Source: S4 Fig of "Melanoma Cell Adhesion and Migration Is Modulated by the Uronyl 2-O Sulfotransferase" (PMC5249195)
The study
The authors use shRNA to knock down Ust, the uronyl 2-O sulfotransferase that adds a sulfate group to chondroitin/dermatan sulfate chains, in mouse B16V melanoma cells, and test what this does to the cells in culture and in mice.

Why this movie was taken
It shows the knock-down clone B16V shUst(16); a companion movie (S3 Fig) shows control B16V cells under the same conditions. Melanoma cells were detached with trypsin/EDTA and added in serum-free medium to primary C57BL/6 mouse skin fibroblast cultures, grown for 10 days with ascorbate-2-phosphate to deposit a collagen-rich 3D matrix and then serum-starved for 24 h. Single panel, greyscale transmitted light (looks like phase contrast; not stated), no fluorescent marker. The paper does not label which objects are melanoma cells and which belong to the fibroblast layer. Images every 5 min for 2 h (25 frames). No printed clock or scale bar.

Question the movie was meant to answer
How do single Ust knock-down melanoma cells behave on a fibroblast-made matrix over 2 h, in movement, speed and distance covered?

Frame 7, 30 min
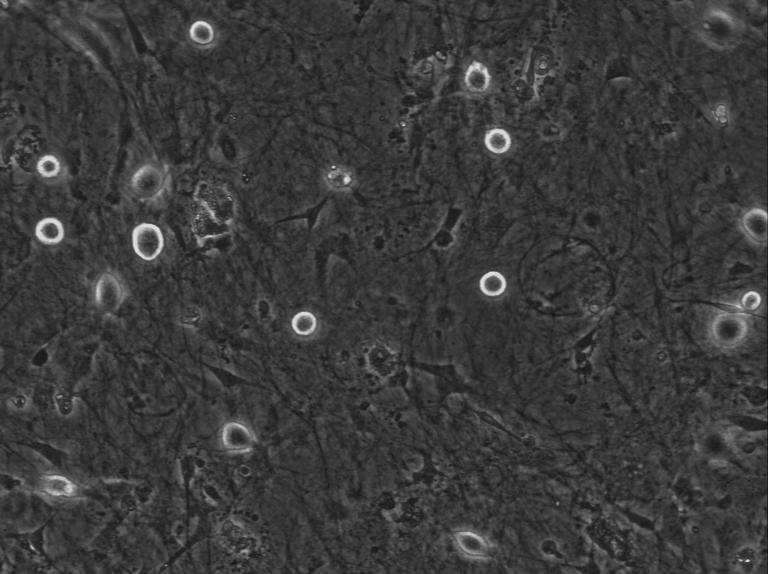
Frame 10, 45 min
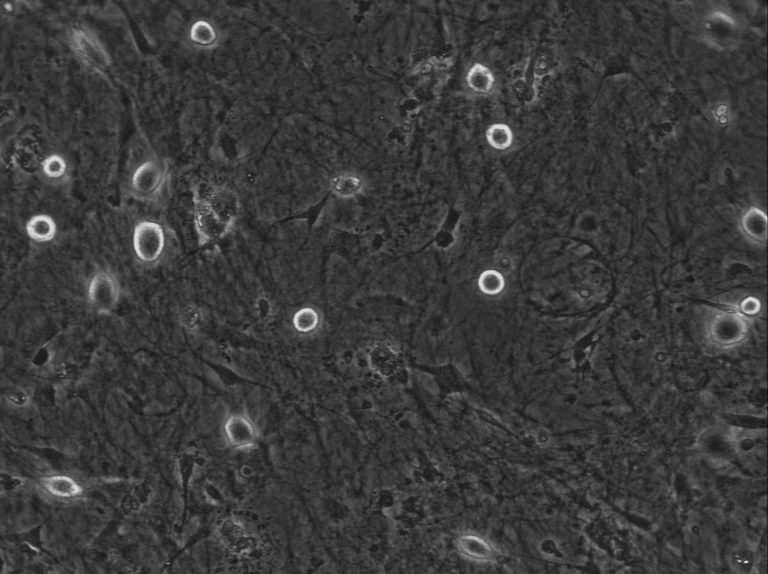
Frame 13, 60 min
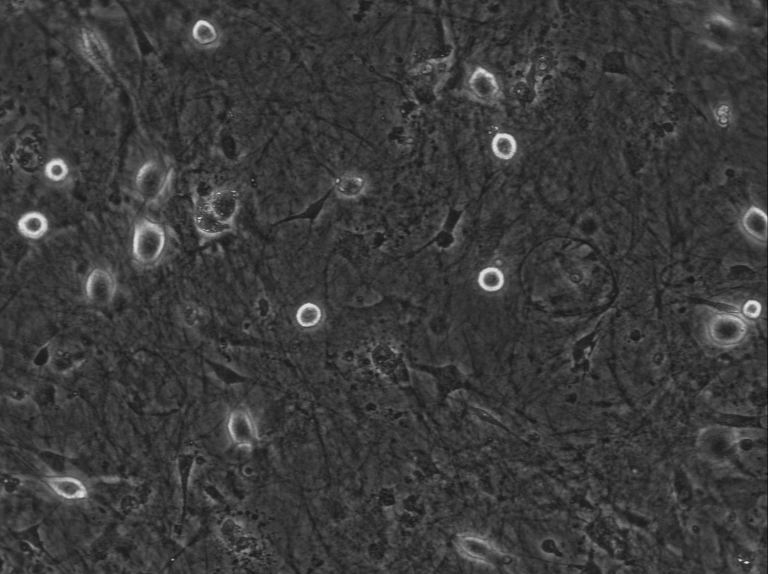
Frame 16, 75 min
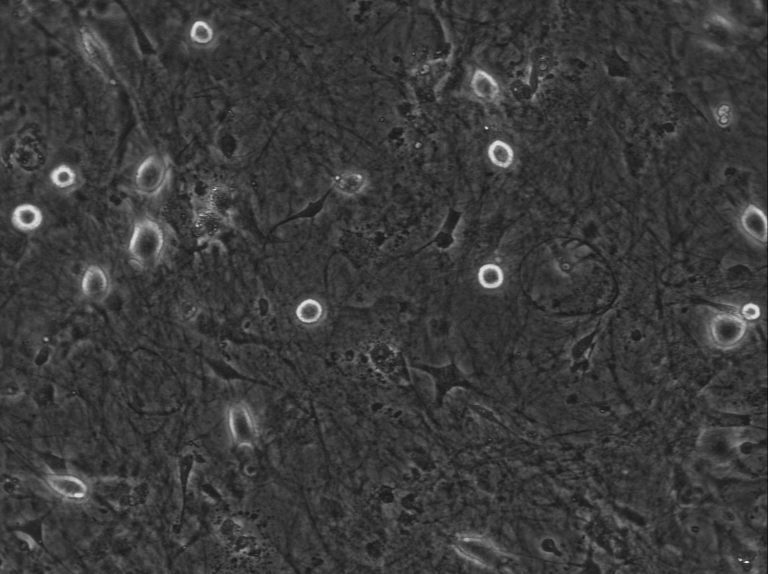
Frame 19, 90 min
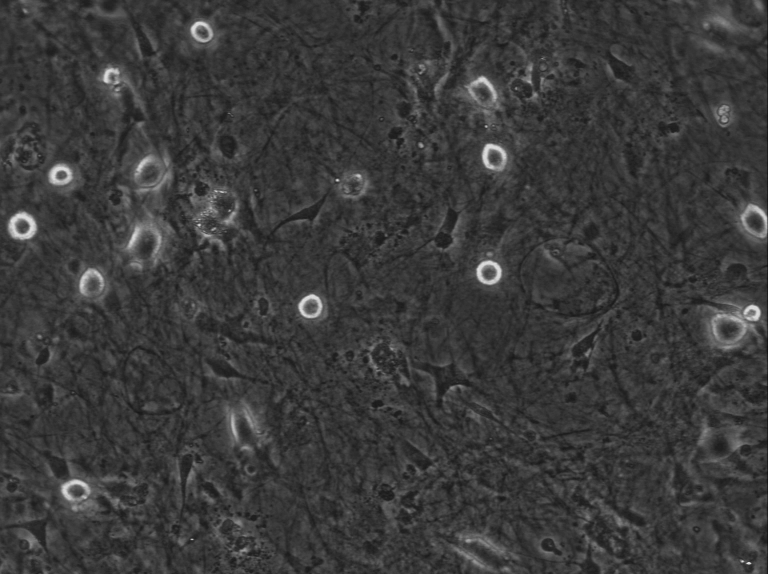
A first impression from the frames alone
A small body with a fan-like edge crosses a large circular outline faster than any tracked melanoma cell. Seen: a ring several melanoma diameters wide sharpens by about 30 min. A small round body with a faint curved edge crosses its interior from about 30 to 100 min, and parts of the ring become hard to follow late in the movie. My earlier tracking put the crossing at about three melanoma diameters, more than twice the speed of the fastest tracked melanoma cell. Inference: it could be the nucleus of a very thin motile cell patrolling a gap or dome in the matrix, a fibroblast nucleus moving inside a broad flat cell, or a carried fragment. If it is a cell, the fastest migration here belongs to a flat, low-contrast cell that halo-based tracking would miss.

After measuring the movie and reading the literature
A faint flat body outpaces the tracked melanoma
In one movie, one small bright-centred body with faint flanks sits at one edge of a large ring in the fibroblast layer, crosses it nearly straight in about 65 minutes and parks at the far edge, gaining more ground than any tracked melanoma cell; it may be part of a flat non-tumour cell crawling in the layer, but its identity is untested.

What this object is has not been tested: the movie has no labels or scale bar. What follows is one body, one crossing, in one of two movies.

Primary skin fibroblasts built matrix for ten days and Ust knock-down melanoma cells were added. The paper tracks the melanoma cells; this finding concerns the layer beneath. A dark, nearly circular outline about three and a half melanoma diameters wide is traceable from the first frame. A small bright-centred body sits at its lower-right edge for about 25 minutes, crosses almost straight, and parks at the upper-left rim by about 95-100 minutes. The rim and outside texture hardly move, so it is not drift.

It is not a lone speck. Averaged in the body's own frame, two bright flanks and a dark front about 20 pixels ahead keep a fixed place, far beyond shuffled frames and in both halves of the crossing. The first reader's 'fan' is one of these flanks, not a leading lamella. The moving unit is compact, about one melanoma diameter, with no clear tail. That fits a small flat cell, but also a nucleus sliding within a very broad static cell. The impression that its front passes the far rim is weak frame by frame.

The speed claim survives only in part. Net displacement over 30 minutes exceeds 23 of 23 knock-down and 38 of 38 control tracks, and over 65 minutes 15 of 15 full-length tracks in each movie, by 1.7 times in its own movie. Path speed over two hours merely equals the busiest knock-down cell and is below two noisy control tracks. Straightness, 0.93 against a median of 0.40, is what sets it apart.

Inference: a motile flat cell is likeliest (about 0.7), a fibroblast being the first candidate (about 0.45). A macrophage, or a moving nucleus, remains open. Debris is unlikely, since real debris nearby jumps and sticks. Early ring sharpening is partly compression; late fading is partial.

The control has a similar outline with no crossing in any frame checked. One event cannot say anything about Ust.

The paper's figure for this experiment plots melanoma only. The nearest work opened shows fibroblasts moving around and spanning a gap; persistent stromal crawling is ordinary. The remaining lesson is practical: tracking bright halos overlooks such faint movers, without affecting the melanoma comparison. A nuclear dye with cell-type labels, plus collagen imaging, would decide.

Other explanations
1. Nucleus (with nucleolus) or large vesicle moving inside a broader static cell: about 0.22, raised because the co-moving unit is only about 40 x 30 px with no tail and the surroundings are static. Against: start outside or on the rim, so the cell would have to be larger than the ring.
2. Macrophage or other immune cell from the primary culture: about 0.2. For: compact, persistent, possible ingested particle. Against: nothing diagnostic either way.
3. A melanoma cell already flat: about 0.05. For: some melanoma cells flatten in the movie. Against: flat and faint from 0 min.
4. Floating or carried debris: about 0.03. Real debris jumps from (514,240) in frame 9 to the nearby sphere and stays beside it; the body moves steadily with attached flanks.
5. Drift, focus or compression: does not explain the movement; compression explains part of the ring sharpening.
Gap edge, fibre loop, dome or cell border for the ring: cannot tell.

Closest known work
Nearest opened: PMC4799373 (passages), fibroblasts closing a hole in a collagen microtissue; edge cells move tangentially and later span the gap. Same: stromal cells moving at a round boundary. Differs: a cut tissue over 24 h, and no straight rim-to-rim run in the passages read; our ring is not known to be a gap.
PMC6342997 (passage): cancer cells and fibroblasts in 3D collagen; nothing like this in the passage read.
Abstracts only: PMC8468995 (macrophages growing in mouse lung fibroblastic cultures), PMC6478854 (macrophages moving toward contracting fibroblasts).
Left as new: only this single unlabelled instance. Eight searches found no exact match; that is a limited search.

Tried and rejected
- Drift as cause.
- Dense bright-spot tracking: about 2,200 spots a frame, missed the body.
- Background-subtracted mover search: body only in fragments, many texture tracks; coarse screen only.
- Whole interior moving as one cell: no coherent shift, but several patches unmatchable.
- Automatic NW rim position: locked on an interior line; dropped, which weakens 'front passes the rim'.
- 'Thin elongated spindle': the co-moving unit is compact with no clear tail; withdrawn.
- 'Faster than any melanoma' as path speed: not supported; as net displacement: supported.
- Conversion to um/min: no scale bar.
- Sector rim fit: too noisy.

